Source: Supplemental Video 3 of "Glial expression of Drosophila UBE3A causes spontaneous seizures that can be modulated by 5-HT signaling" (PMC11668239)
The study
The authors overexpress dube3a, the Drosophila version of UBE3A (extra copies are linked to Dup15q syndrome), in glia (repo-Gal4) or neurons (nsyb-Gal4). Controls are the same drivers crossed to w1118. They compare movement and electrical activity in adult flies.

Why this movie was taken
It shows the tethered-fly preparation. An intact fly is glued to a tungsten pin, with sharpened tungsten electrodes in the left and right dorsal longitudinal flight muscles (DLMs) and a reference electrode in the abdomen. Left: greyscale video of the fly; red text gives date, clock time, genotype, sex and age, plus settings not explained in the paper. Right: left (top) and right (bottom) DLM voltage in green, in mV against seconds, in a 5 s window; the white line appears to mark the current moment. The first clip is labelled repo/dube3a (male, 3 d), the last nsyb/w118 (female, 0 d; presumably the nsyb>w1118 control). Intervening clips, frame rate and spatial scale are unknown.

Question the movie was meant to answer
What does spiking in the two flight muscles look like in each fly shown, and what is the fly doing meanwhile?

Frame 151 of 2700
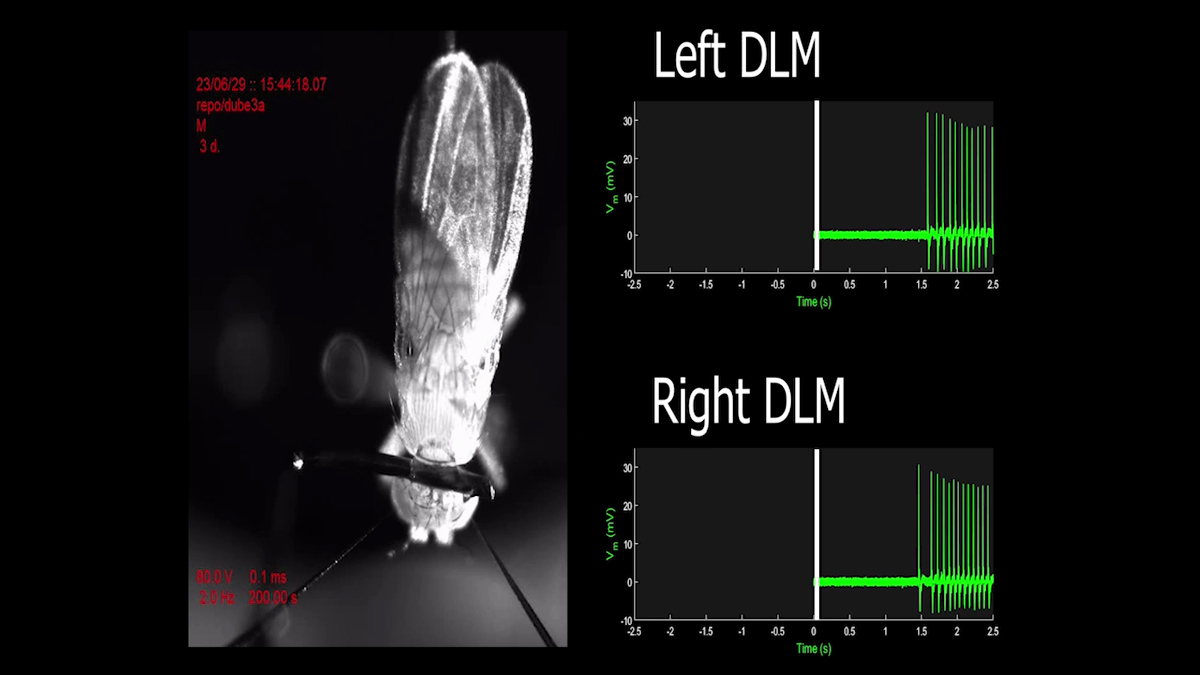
The dorsal longitudinal muscles (DLMs) are the indirect flight muscles that drive the wing downstroke by deforming the thorax. Each fibre has one motor neuron, and each motor-neuron spike evokes one large muscle spike (PMC10232364), so the electrodes read out central motor output on each side. In *Drosophila* flight, these stretch-activated fibres contract at about 200 Hz while each spikes at only several hertz; calcium from the spikes keeps them active rather than timing each wingbeat. DLM spikes therefore do not by themselves prove flight.

This male overexpresses dube3a in glia, which normally buffer potassium and clear transmitter around neurons. The opening title calls the clip a "spontaneous seizure": the authors read the coming spikes as unevoked and abnormal. The overlay nevertheless prints 80 V, 0.1 ms, 2 Hz and 200 s, so whether a stimulus is being delivered has to be judged from the traces.

At the current moment the wings lie folded over the abdomen, and both muscles sit at a flat baseline near 0 mV. The trace ahead of the time line shows about 1.5 s more of quiet, then trains of roughly 25–30 mV spikes. The right DLM starts slightly before the left, and both then fire at roughly 10–15 Hz, with spike height declining modestly. One frame cannot show what the body does during them.

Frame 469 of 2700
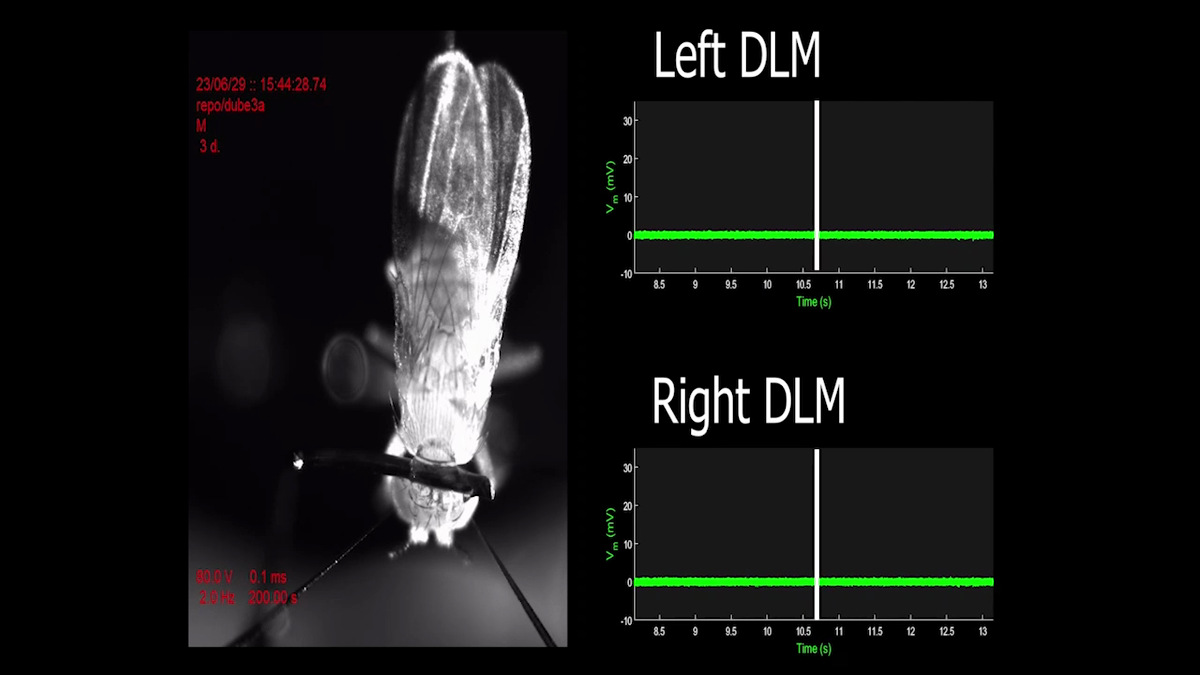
The motor neurons to both DLMs produced one discharge lasting about 3.6 s, which then wound down to silence. The right muscle led by about 0.1 s; both fired fastest within the first second, at roughly 10–15 Hz, at or just above the 3–12 Hz reported for these neurons in tethered flight (PMC10232364). Intervals then lengthened until each muscle's last spike at about 5.1 s, and the traces stay flat through 13 s. The shared envelope suggests common central drive that faded, while unequal spike timing shows the two sides were not locked together.

Spike height fell during rapid firing and partly recovered as firing slowed, consistent with incomplete recovery of muscle excitability between spikes, probably involving calcium channels.

The leg motor system took part in the onset. As the first spikes arrive at 1.5–1.7 s, legs on both sides sweep outward, and they keep moving until about 3 s; they then stay splayed and nearly still while the DLMs spike for another 2 s and through the silence that follows. The wings stay folded without wingbeat blur, so this is not sustained flight. A discharge that starts in leg and flight circuits together fits the authors' label of seizure, but this clip alone cannot tie it to glial dube3a.

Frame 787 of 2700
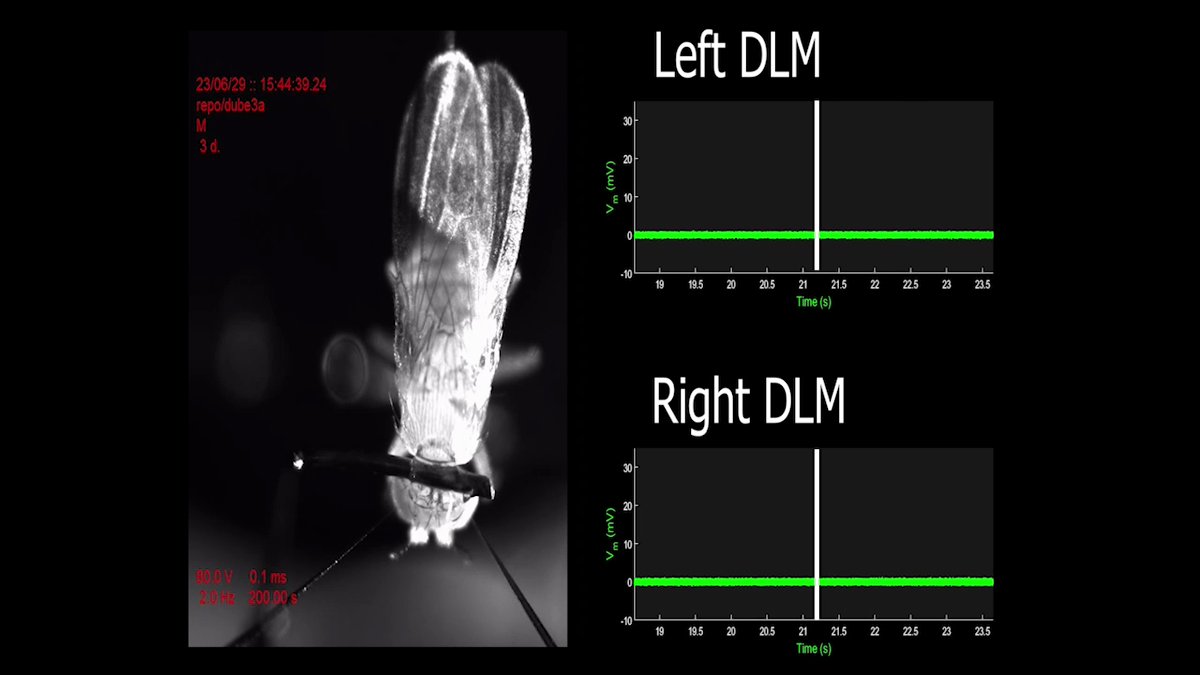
The flight motor neurons produced a second discharge after about 9 s of silence, so the first was not a one-off. It follows nearly the same course: the right DLM starts at about 14.4 s and the left about 0.2 s later. Both fire at roughly 10–12 Hz, then slow until the left stops near 17.6 s and the right near 17.9 s. Spike height again sags during fast firing and recovers as intervals lengthen, supporting use-dependent muscle excitability over electrode drift.

This time the body responds without a leg kick. Within about 0.1 s of the first right spike, the folded wings jerk sideways and slightly headward by about 2% of body width, hold there through the train, then creep back over about 2 s as spiking thins out and stops. The thorax shows no matching shift and the legs barely stir. DLM spikes raise muscle calcium, so sustained tension pulling on the wing bases is a likely cause, perhaps with help from other wing or abdominal muscles. The wings never beat.

The repeated right-side lead and gradual wind-down suggest a central circuit that activates as a unit, then slowly loses drive, probably through synaptic depression or slow potassium currents. Impaired glial clearance could favour such recurrence, but this movie has not tested that. The quiet baselines carry no 2 Hz artefact, which argues against stimulation at the printed rate.

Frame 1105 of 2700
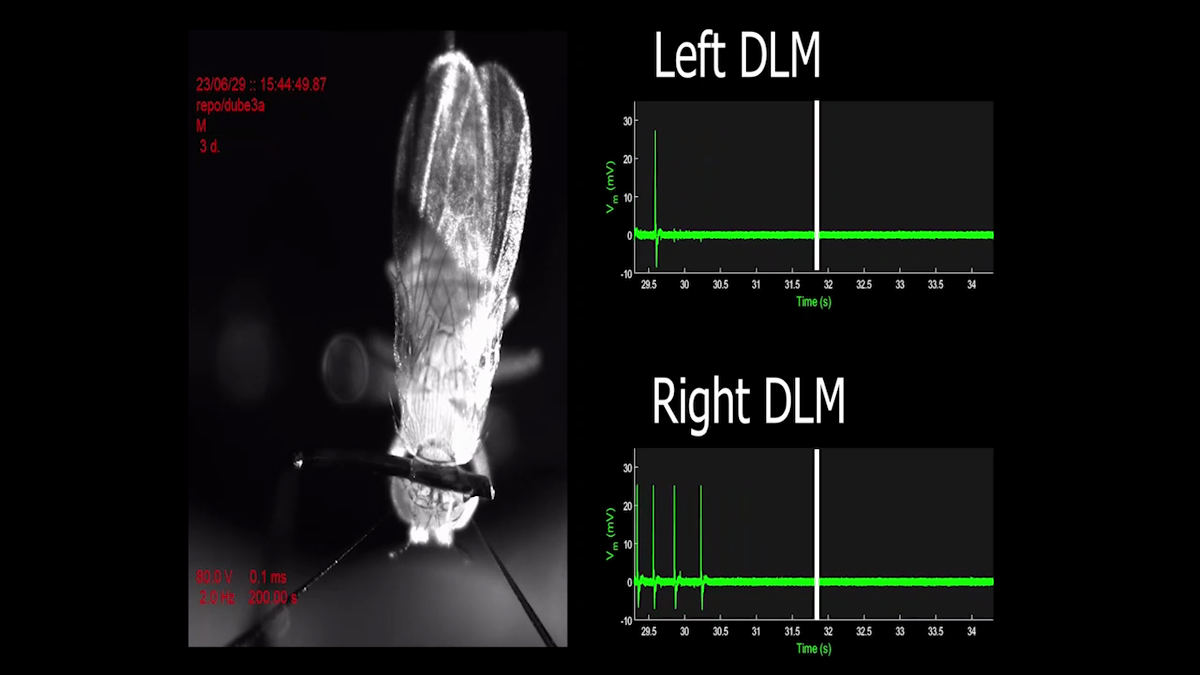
The flight motor neurons fired a third discharge. The right DLM starts near 27.0 s with a lone spike, pauses about 0.3 s, then fires at about 10–12 Hz until 30.2 s. The left joins near 27.4 s, reaches only about 7–9 Hz and stops by 29.6 s, so left-side recruitment was weaker and shorter this time.

The folded wings shift again, in the same direction as in the second discharge. They move at about 27.0–27.3 s, stay displaced through the train, and drift back over about 1.5 s after the last spike. Most of this shift develops during the pause after the lone right spike, before the train begins, so DLM tension alone may not explain it. The baselines also roughen about half a second before the first spike; other muscles outside the recording are probably active early in the same event. The legs barely move, and there is no flight.

Burst onsets near 1.5, 14.4 and 27.0 s are about 13 s apart, with roughly 9 s of silence between bursts. Three events hint at a slow rhythm: the central circuit probably exhausts its drive, then recovers, perhaps through slow potassium currents, synaptic recovery or pump activity. Tiny left deflections at the right muscle's last two spikes are probably electrical spread, implying the large spikes are local to each muscle.

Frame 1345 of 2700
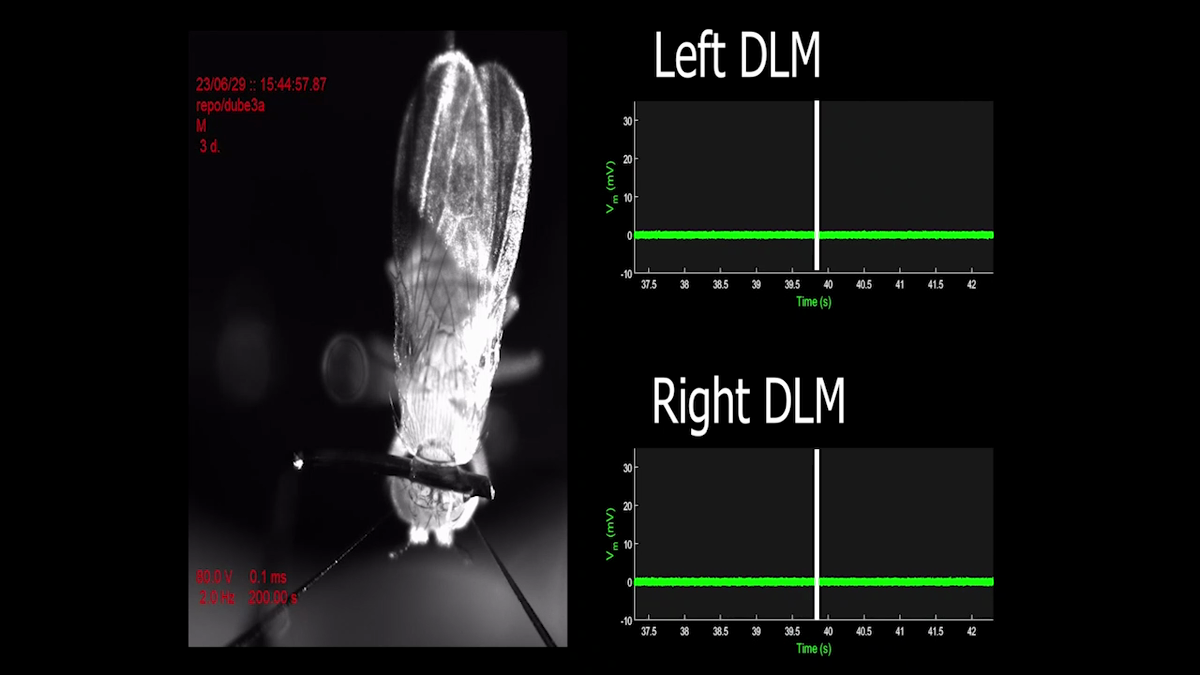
The flight motor neurons have stayed silent since the third discharge. Neither DLM spikes between the right muscle's last spike at 30.2 s and the end of the displayed trace at 42.3 s, so this pause lasts at least 12 s, against about 9 s for the two before it. A burst on the earlier schedule would have begun near 39.5–40 s. The 13 s spacing therefore does not hold as a fixed rhythm, and a strict central clock looks less likely.

The third burst recruited the left side weakly, so excitability in the shared circuit may be waning, with recovery now taking longer. Irregular spontaneous onsets would fit equally well.

The baselines also lack the slight roughening that preceded the third burst. The wings have settled and make none of the shifts that accompanied the bursts, and the visible legs hold their posture, so behavioural quiet accompanies the motor silence. Both traces had sharp, full-sized spikes up to the end of the burst, which makes sudden electrode failure on both sides an unlikely explanation.

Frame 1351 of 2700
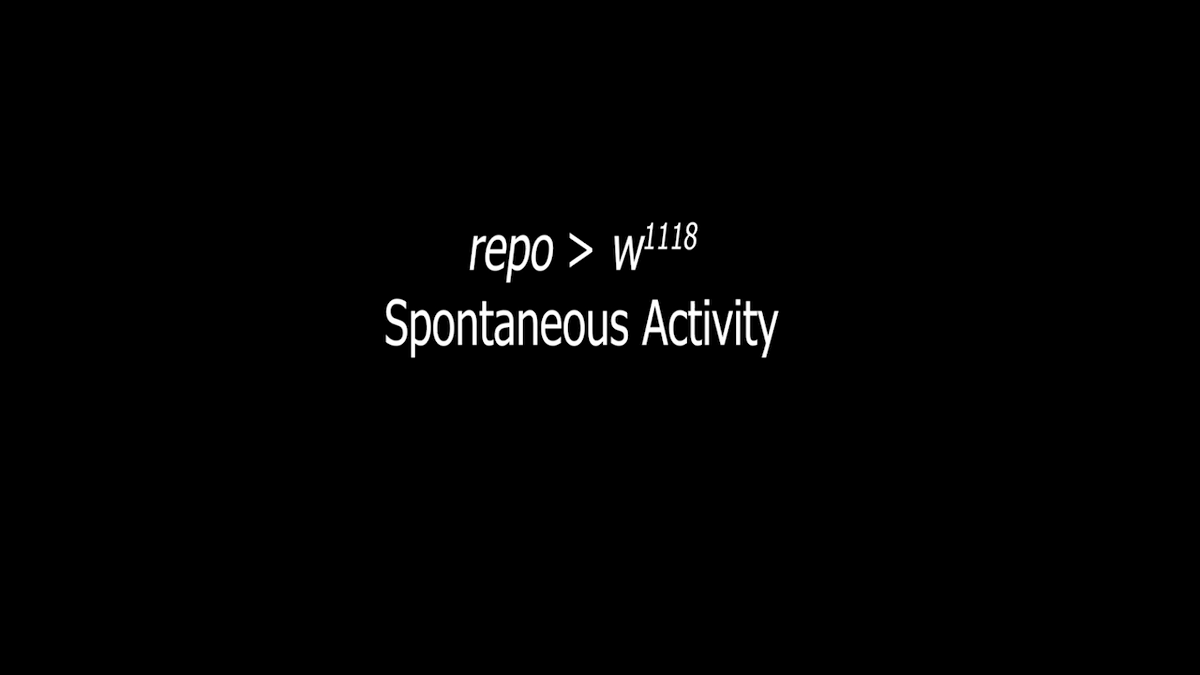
No new muscle activity is shown here: the glial dube3a recording has ended, and a title introduces spontaneous activity in repo>w1118. This control keeps the glial Gal4 driver but lacks the dube3a transgene, so its glia should make only normal levels of the protein. If excess dube3a impairs glial potassium buffering or transmitter clearance, the control's flight motor neurons should be less prone to recurrent discharges with the wings folded. Similar bursts in the control would instead point to the driver background, tethering or electrode insertion.

The first clip's title said "spontaneous seizure"; this one says "spontaneous activity". The authors thus treat both as unevoked but call only the first a seizure. That fits the first fly's traces, which carry no 2 Hz artefact although 80 V and 2 Hz stayed printed throughout, so those settings were probably entered without pulses being delivered. The first fly leaves three discharges, then at least 12 s of silence. One fly per genotype can illustrate a difference but cannot establish it.

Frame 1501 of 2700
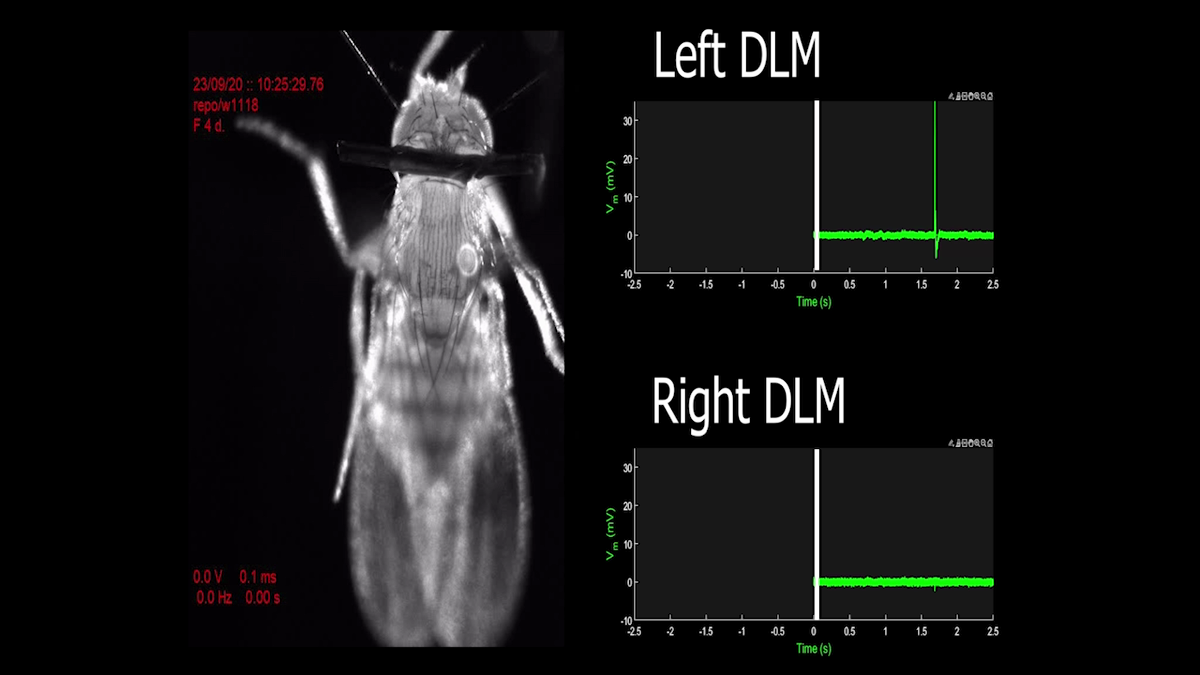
The control's flight motor system is nearly silent as its clip opens. This 4-day female repo/w1118 fly has its wings folded and several legs extended. Both DLM baselines are flat except for one left-DLM spike, about 1.7 s ahead of the current moment. It exceeds the 35 mV scale and undershoots to about −6 mV before recovering within a fraction of a second. The right muscle shows only a tiny coincident deflection, probably electrical spread.

One left motor neuron probably fired once without recruiting a train or its right-side counterpart. That one-sidedness argues against the giant-fibre escape pathway, which normally drives both sides almost together. In the first fly, spikes built into bilateral trains lasting seconds; here excitation has not spread within the 2.5 s displayed.

The printed stimulus settings are zero here, unlike the first fly's 80 V and 2 Hz. The first fly's traces showed no pulses at that rate, so this probably does not separate the two recordings, but sex and age also differ.

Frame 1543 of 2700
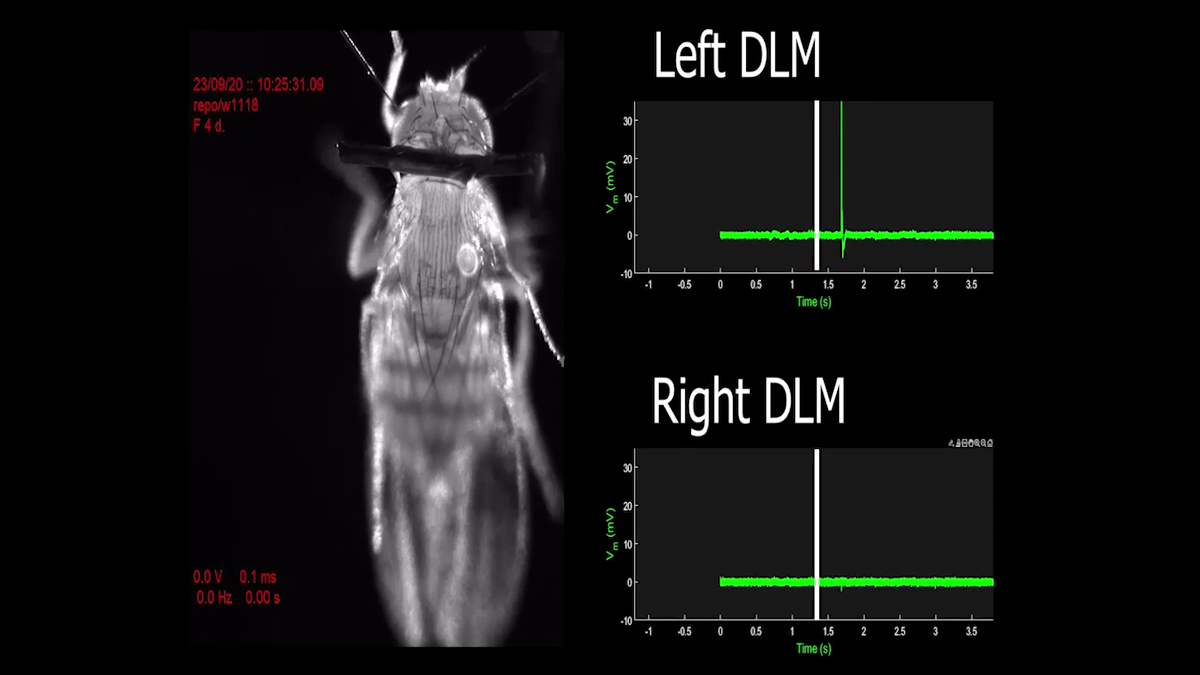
The control fly is driving its legs vigorously while its flight motor neurons stay silent. Over about 1.3 s of clock time, legs on both sides repeatedly flex, extend and change position, and neither DLM spikes. The extended legs at the start of the clip were one posture in ongoing movement.

Leg motor circuits in the thoracic ganglia are therefore active without a DLM spike so far, so this control's DLM silence is not simply general inactivity. Part of the movement is wing grooming: a left leg lies across the left wing at about 0.7 s without displacing it, a leg on the right reaches onto the right wing base at about 0.8 s, and by 1.3 s the left hind leg is beginning to tilt the left wing inward. The rest is probably walking-like stepping or struggling without a foothold. The wings stay folded.

Small undulations of the left baseline could be distant leg-muscle activity or slight electrode motion. The lone left spike is still about 0.35 s ahead, and no train follows it through 3.8 s, which supports an isolated motor-neuron spike.

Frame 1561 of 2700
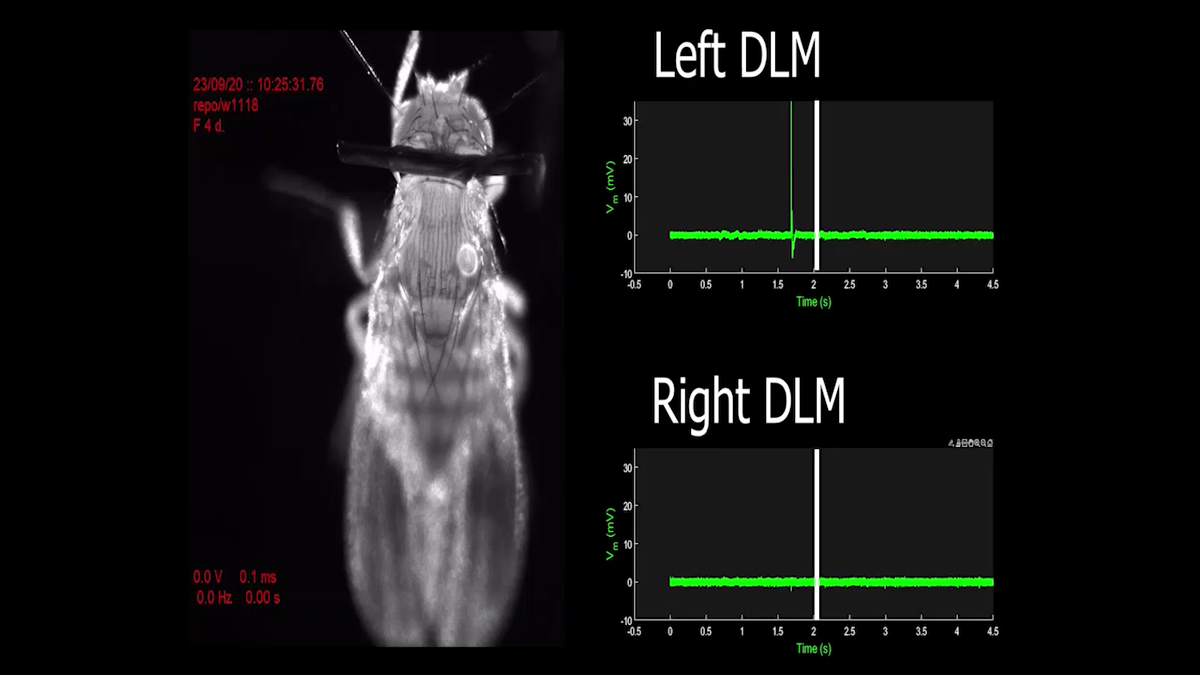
The control's left flight motor neuron fires its single spike while the hind leg on that side is working against the wing, so the spike probably belongs to grooming. The hind leg starts tilting the left wing inward at about 1.3 s. By 1.67 s it has pushed the wing's outer edge in by over a quarter of the width of the folded wings, and the left DLM spikes at 1.7 s, near the peak of the push. By 1.8 s the leg is clear and the wing springs back flat, still folded. The leg contact at about 0.7 s, which left the wing in place, evoked no spike.

DLM firing has been linked to grooming as well as flight pattern generators (PMC8805199). One DLM twitch could help position or stiffen the wing against the leg, or bending of the wing could briefly excite the motor neuron through wing mechanosensors. One coincidence cannot separate these.

The other legs keep moving after the hind leg withdraws, yet neither muscle spikes again through 4.5 s, so general leg activity is not enough. Unlike the first fly's seconds-long bilateral trains, this brief, one-sided output looks like normal behaviour.

